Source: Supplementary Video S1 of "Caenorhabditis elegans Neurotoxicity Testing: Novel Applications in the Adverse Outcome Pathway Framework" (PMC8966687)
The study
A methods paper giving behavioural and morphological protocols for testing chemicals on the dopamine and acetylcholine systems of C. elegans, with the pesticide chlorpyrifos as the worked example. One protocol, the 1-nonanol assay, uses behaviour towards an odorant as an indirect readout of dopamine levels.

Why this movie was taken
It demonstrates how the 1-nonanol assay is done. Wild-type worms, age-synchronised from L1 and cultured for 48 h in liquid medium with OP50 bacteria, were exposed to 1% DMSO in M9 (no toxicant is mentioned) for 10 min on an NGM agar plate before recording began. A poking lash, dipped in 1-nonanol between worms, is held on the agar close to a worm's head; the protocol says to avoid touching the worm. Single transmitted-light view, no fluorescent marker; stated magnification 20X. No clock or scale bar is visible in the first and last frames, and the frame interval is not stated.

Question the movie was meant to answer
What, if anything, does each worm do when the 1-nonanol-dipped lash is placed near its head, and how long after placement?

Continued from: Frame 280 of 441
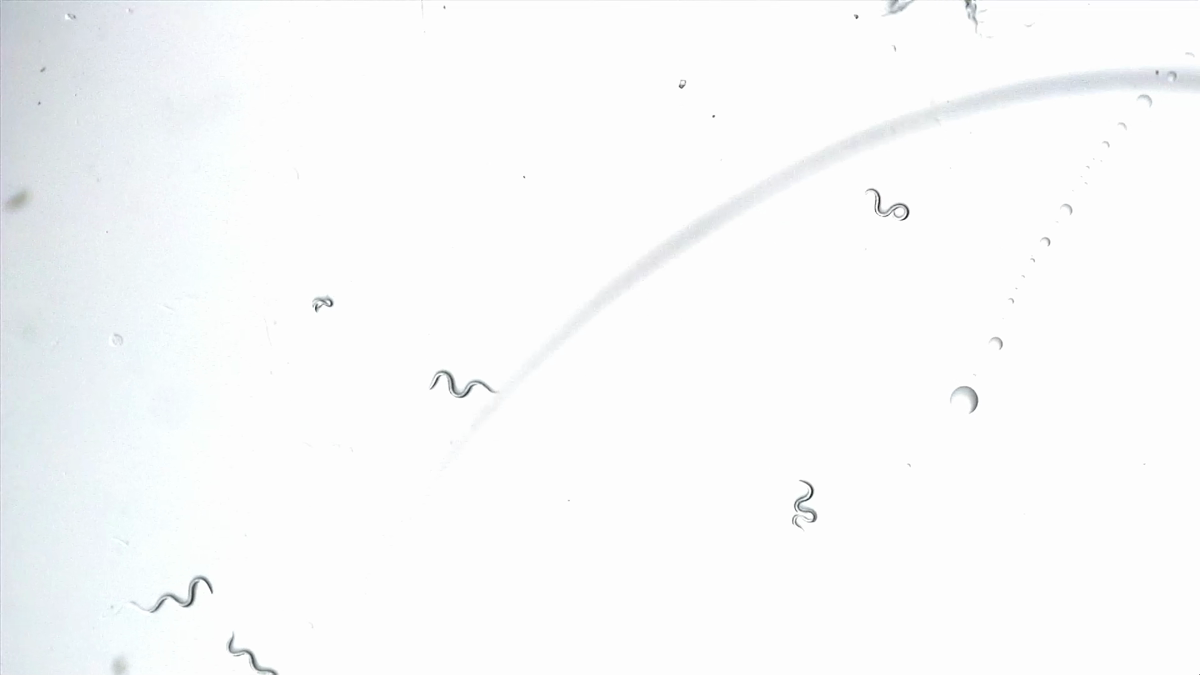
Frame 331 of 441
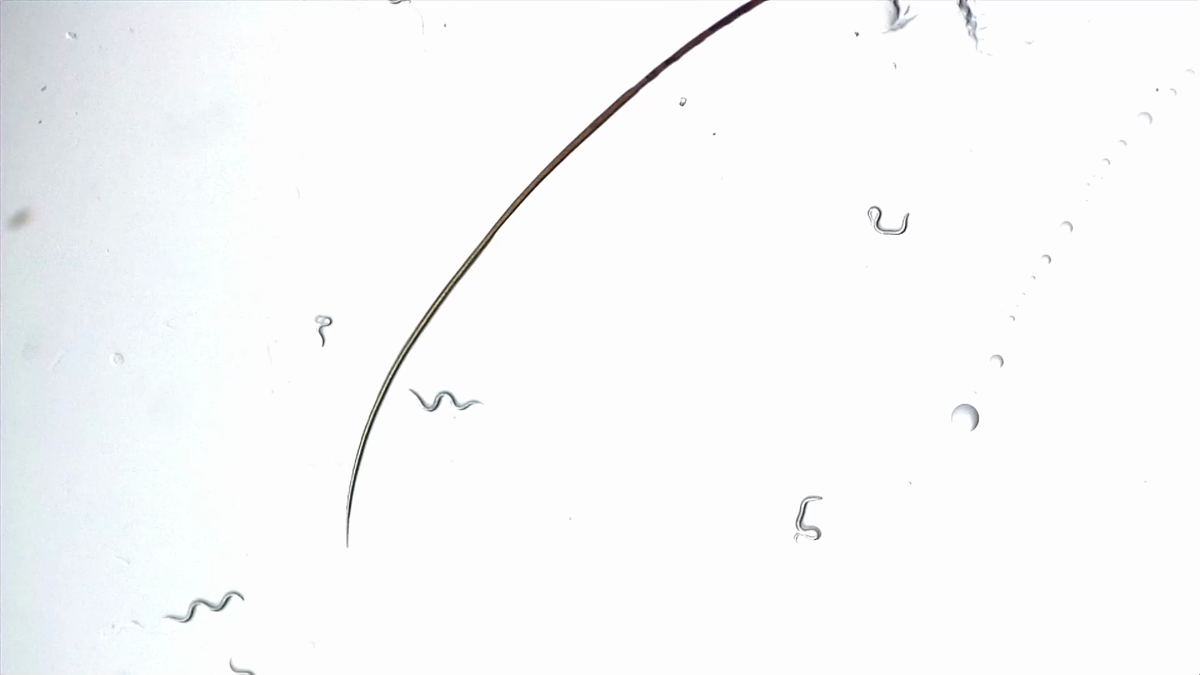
The long, wavy worm now receives the closest thing to a head test, and its forward drive fades. The lash is carried over its body to its head side; around frames 308 to 311 the beaded shaft passes right at the nose, so close that a brief touch cannot be excluded. It then moves ahead of the worm and lands on the agar by about frame 318, settling about a quarter of a body length from the head. The worm gains about a quarter of its length in the interval, sliding through a middle bend that stays almost fixed, as in forward crawling. Most of this gain comes before the shaft lands.

The slowdown therefore coincides with the lash's arrival. Early sensing by nose neurons, mechanical disturbance and spontaneous variation could each explain it, and no reversal follows yet. The beads disappear as the shaft settles, which fits a liquid coat, perhaps 1-nonanol, spreading onto the agar.

The lower-left worm crawls toward the tip, still over a body length off. The upper-right worm, the earlier middle worm, uncurls its probable head but hooks its tail end; the lower-right worm stays folded and sweeps its upper end. The small looped worm extends one end.

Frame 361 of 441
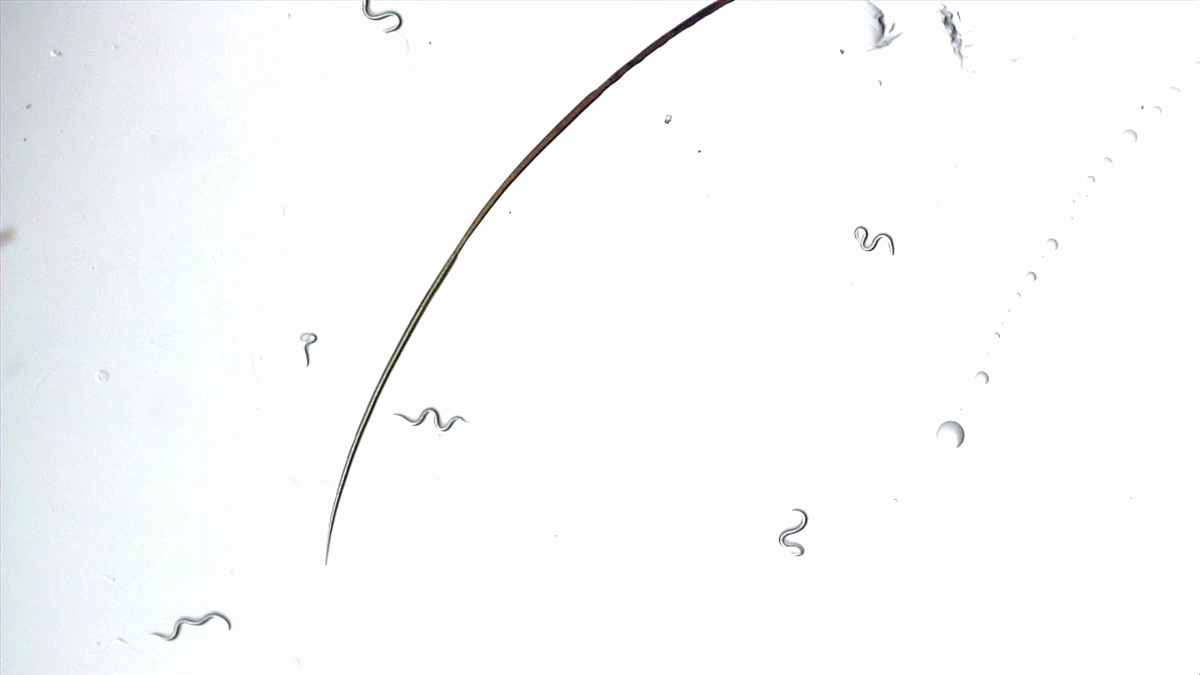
The long, wavy worm has paused rather than reversed. Measured against fixed debris, its middle bend and fine trailing end stay put while its probable head swings through a small arc, so neck muscle is still active while the body makes no net travel. The shaft remains about a quarter to a third of a body length from that head. In other work, repellent odours can suppress forward drive before backward motor output takes over, so this stall could be early sensing; it also repeats the earlier middle worm's pause beside the shaft. But the lower-left worm, over a body length from the tip, also stops progressing and only bends its leading end away from the tip, so ordinary pausing with head steering remains likely.

The lower-right worm sweeps its upper end and begins to open into an S. The upper-right worm keeps its hooked tail end while its probable head swings; the small looped worm stays looped. Another worm creeps in at the upper edge. The lash shaft is briefly lifted along part of its length and resettled, which blurs the start of any delay.

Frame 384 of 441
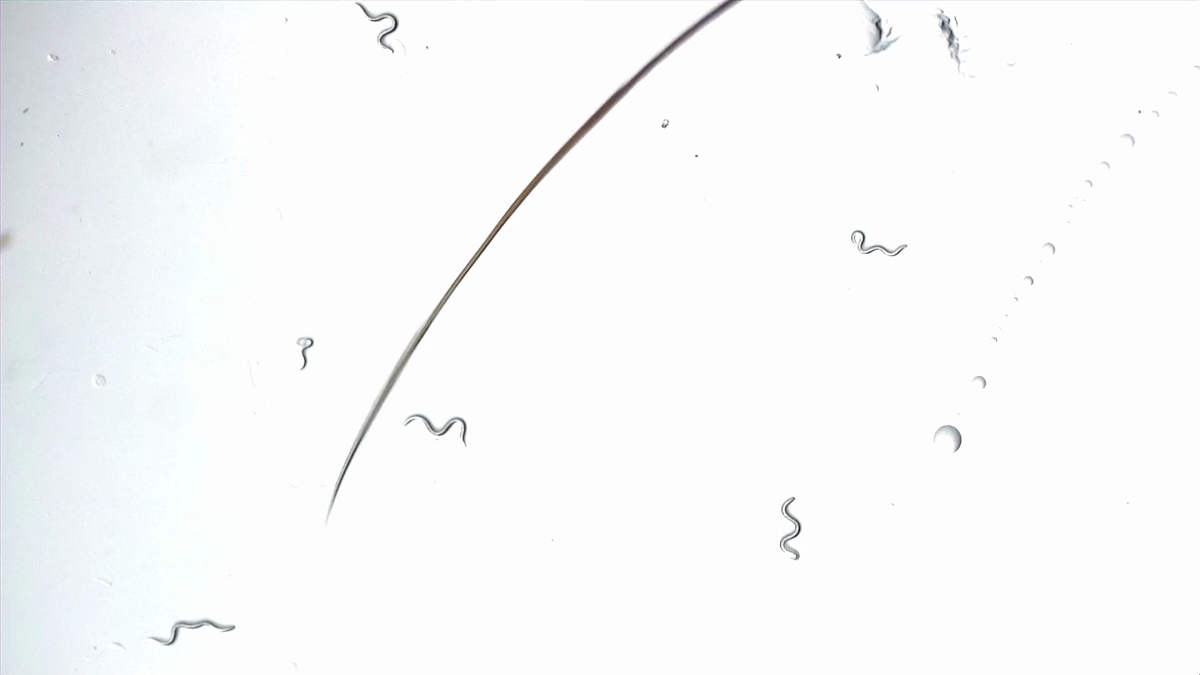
The long, wavy worm now gives the clearest candidate avoidance response in the movie: its motor output has probably switched from forward to backward. From about frame 367, measured against fixed debris, its probable head draws back about a sixth of its body length from the lash shaft while its fine tail hooks into a new bend. The body slides tail-first through bends that stay nearly in place, as expected if A-type motor neurons drive waves from tail to head. The worm had crawled steadily the other way for most of the movie, so mistaking head for tail is unlikely.

The withdrawal is under way before the lash lifts, so lifting did not trigger it. It starts roughly 50 frames after the shaft landed beside the head. Because the shaft passed very close to the nose and was resettled meanwhile, and the frame interval is unstated, this is a rough count and not a scored delay. A spontaneous reversal remains possible.

The lower-left worm, still far from the tip, unhooks its leading end without retreating, the lower-right worm straightens, and the upper-right worm keeps its tail end hooked while its probable head sweeps, so backing up is not general.

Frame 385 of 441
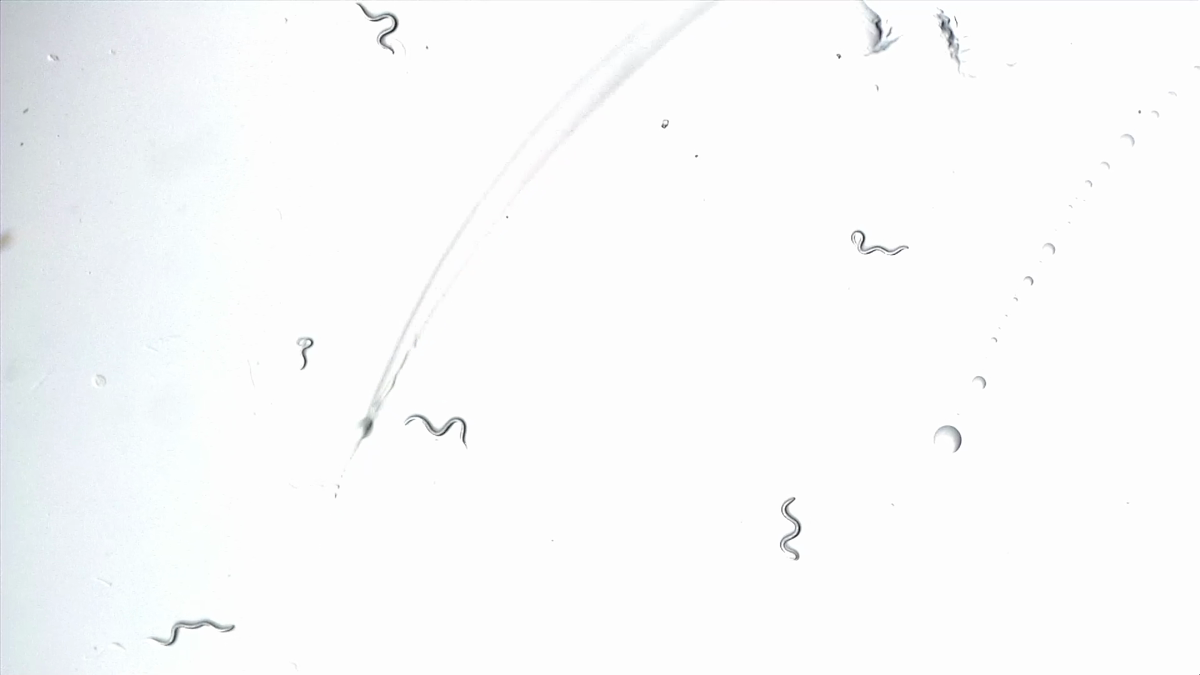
The worms do not visibly change posture or position in this single-frame step, so it neither adds to nor weakens the long, wavy worm's candidate reversal. That worm's probable head and fine tail keep their places, and one frame is probably too short for a wave of muscle contraction to shift the body measurably.

What changes is the worm's likely chemical surroundings. As the lash lifts, broken streaks and specks appear along its former contact line, and a small dark bulge, probably liquid drawn up between lash and agar, sits about half a body length from that head. This strengthens the view that the shaft was wet and touching the agar. If the liquid is 1-nonanol, nose neurons such as ASH could have been exposed from much of the shaft, not just the tip, and lifting the lash does not end the stimulus. Further retreat could therefore reflect residual odour or spontaneous backing, and no delay can be scored.

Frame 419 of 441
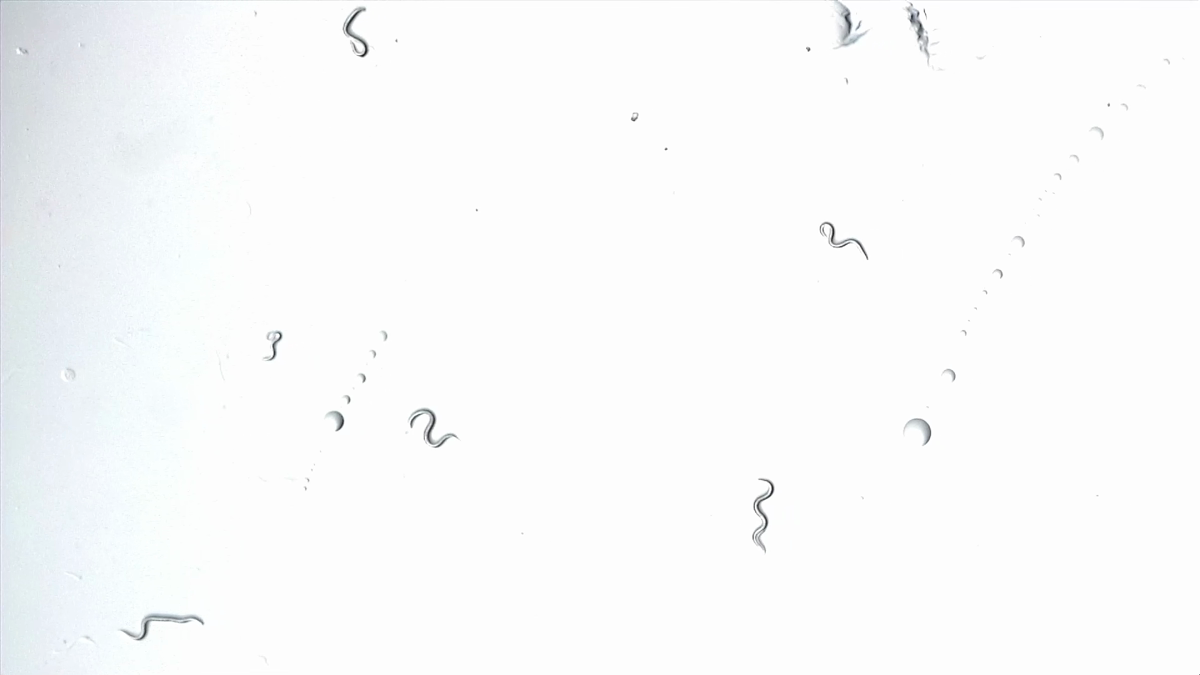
The long, wavy worm keeps backing away after the lash is gone, so the candidate reversal is now a sustained retreat and the strongest avoidance candidate in the movie. Relative to the drops, its probable head draws back by more than a third of its body length. One bend stays nearly fixed on the agar while the body slides tail-first through it, and the fine tail forms new bends. That fits A-type motor neurons driving waves from tail to head. The retreat roughly doubles its distance from the largest new drop.

The drops confirm that the lash left liquid. If it is 1-nonanol, lingering vapour could sustain ASH-to-AVA drive. The earlier middle worm likewise kept backing after its lash had lifted and left drops. A spontaneous long reversal remains possible.

The lower-left worm barely moves, the upper-edge worm crawls inward and starts to fold, and the lower-right worm extends with its upper end sweeping, so backing is not general. The upper-right worm keeps one end ringed while the other sweeps.

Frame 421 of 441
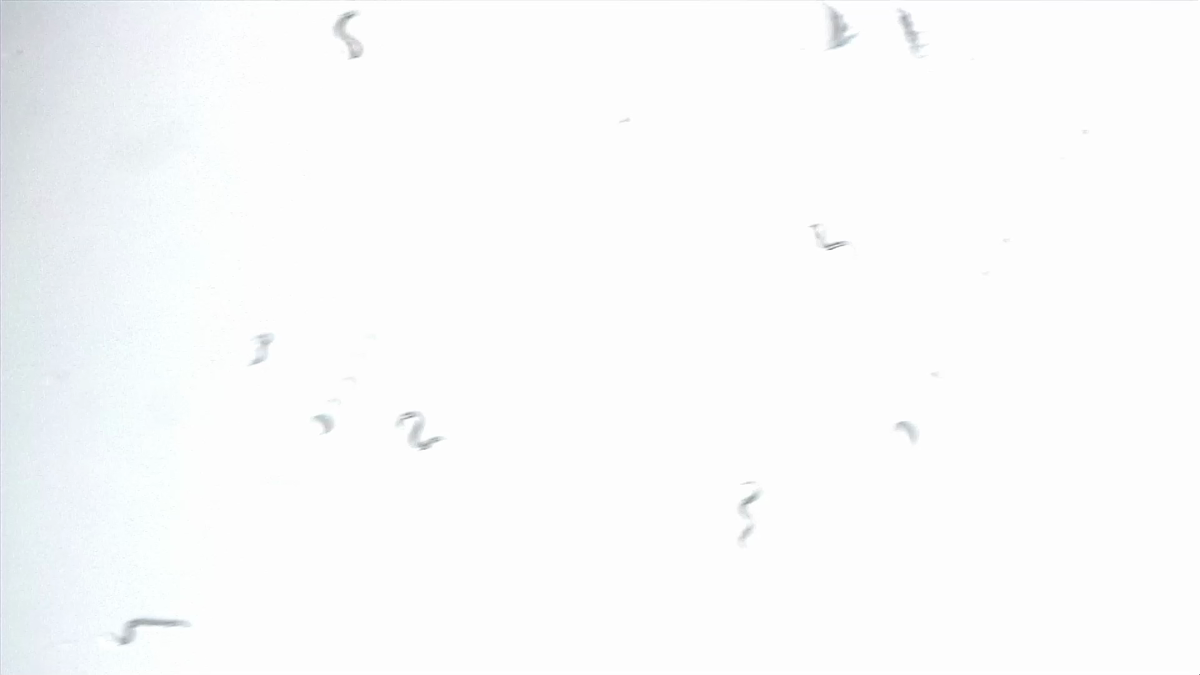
The worms show no behavioural change that can be resolved over these two frames. All of them, along with the drops, shift by nearly the same amount and blur along the direction of travel, so the plate is being moved and this is not crawling. The long, wavy worm keeps its place relative to the largest new drop to within the blur. Its retreat is therefore neither extended nor ended here, and the fine tail bends that would show which way its body waves are running cannot be read.

The movement does matter for what follows. In other work, plate taps and vibration excite the touch receptor neurons, which feed the same command interneurons, including AVA, that drive odour-evoked reversal. Any backing that begins from now on could be mechanical in origin, or could reflect lingering vapour if the drops are 1-nonanol. The retreat up to frame 419 came before this shift, so this shift cannot explain it. No delay can be scored.

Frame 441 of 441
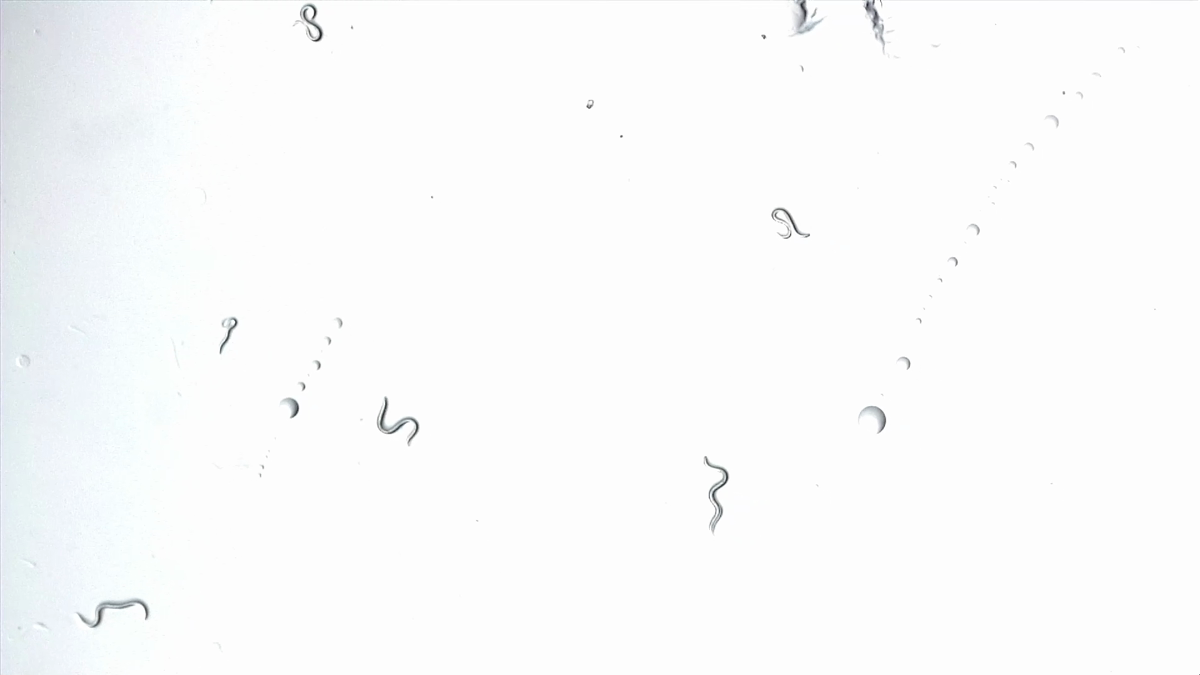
The long, wavy worm keeps sliding tail-first, so its backward motor drive has probably outlasted both the lash and the plate movement. Measured against the new drops, its probable head end draws back about a fifth of its body length. The trough in mid-body stays almost fixed on the agar, while the bend nearest that end unrolls and the fine tail hooks into a new one. Bends lost at the head and added at the tail fit A-type motor neurons driving tail-to-head waves.

Residual odour could sustain this, but plate vibration or a long spontaneous reversal could too. The upper-edge worm folds into a figure-eight and the upper-right worm changes its loop as its tail end slides out, so turning is common without a lash nearby. The lower-right worm creeps along with its upper end extended.

The movie ends with two worms that approached or met the wet shaft, paused, and then backed away: the middle worm first and the long, wavy worm more clearly. Neither gives a cleanly timed delay, and nothing here isolates dopamine's contribution.

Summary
*C. elegans* crawls by passing bends along its body as excitatory cholinergic and inhibitory GABAergic motor neurons alternate muscle activity. In other work, nose neurons such as ASH detect repellent alcohols and, through AVA, switch output from forward (B-type) to backward (A-type) motor neurons; dopamine can tune this.

Times are frame numbers, as the interval is unstated. From 44 to 112 no worm clearly reverses, although a wet lash rests on the agar from about 69. The middle worm crawls toward the shaft, stalls about half a body length away (from about 95), then from about 152 travels tail-first away from it and continues after the lash lifts (169, 257); by 280 its probable head is curled in a ring. The lowest worm also withdraws its head (152), far from the tip and probably spontaneously.

The long, wavy worm is the farthest worm of the early frames and crawls forward steadily until the lash returns. The beaded shaft passes at its nose (about 311) and lands beside its head (about 318). It stalls (331, 361), backs from about 367 (384) and keeps sliding tail-first after the lash lifts (419, 441). Drops left by the lash could prolong odour exposure.

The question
Partly. Two worms approach or meet the wet shaft, pause, then probably back away. The long, wavy worm is clearest: 331 and 361 show the pause, 384 the first withdrawal, 419 and 441 the continuing retreat; its head is identified by its long forward travel before the test. The middle worm (112, 152, 169, 257) shows the same sequence, with its head inferred from its earlier direction and sweeps. In a related octanol assay only backward movement of the tail counts, not a halt or head withdrawal (PMC4121140); both worms show it. Most others were never presented with the lash at the head.

The delay can only be counted roughly: about 50 frames from the shaft landing to backing in the long, wavy worm, and about 80 in the middle worm, which was still approaching after the shaft landed. The frame interval is unknown, so neither converts to seconds. The shaft may have brushed the long worm's nose and was resettled later. The lowest worm's retreat shows that reversals also occur without a close lash. Dopamine's role is untested.

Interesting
1. Both candidate responders stall for roughly 50 frames before backing, and both keep backing after the lash lifts (112–257, 331–441). Forward drive may be suppressed before backward drive wins. Low confidence: two worms, no lash-only control. Calcium imaging of AVB and AVA during timed odour or solvent delivery, including in ASH-defective worms, would test this.

2. Drops line both former lash positions (257, 280, 419). That liquid was left is nearly certain; that it is 1-nonanol is only plausible. Residual vapour could prolong responses, expose neighbouring worms or adapt them; with 1-octanol, repeated exposure slows wild-type responses (PMC11040396). Compare dry, water-dipped and 1-nonanol-dipped lashes, on fresh and previously used agar, and identify the residue chemically.

3. Several worms form tight loops, some far from any lash (44, 441), while the middle worm rings its head after its reversal (280). The latter resembles the turn that follows touch-evoked backing (PMC3614513); the others may be local search after food removal, or an effect of DMSO or of moving from liquid to agar. The loops are clear; their cause is unknown. Track turning on lash-free plates with and without DMSO, with and without food, and at several times after transfer.

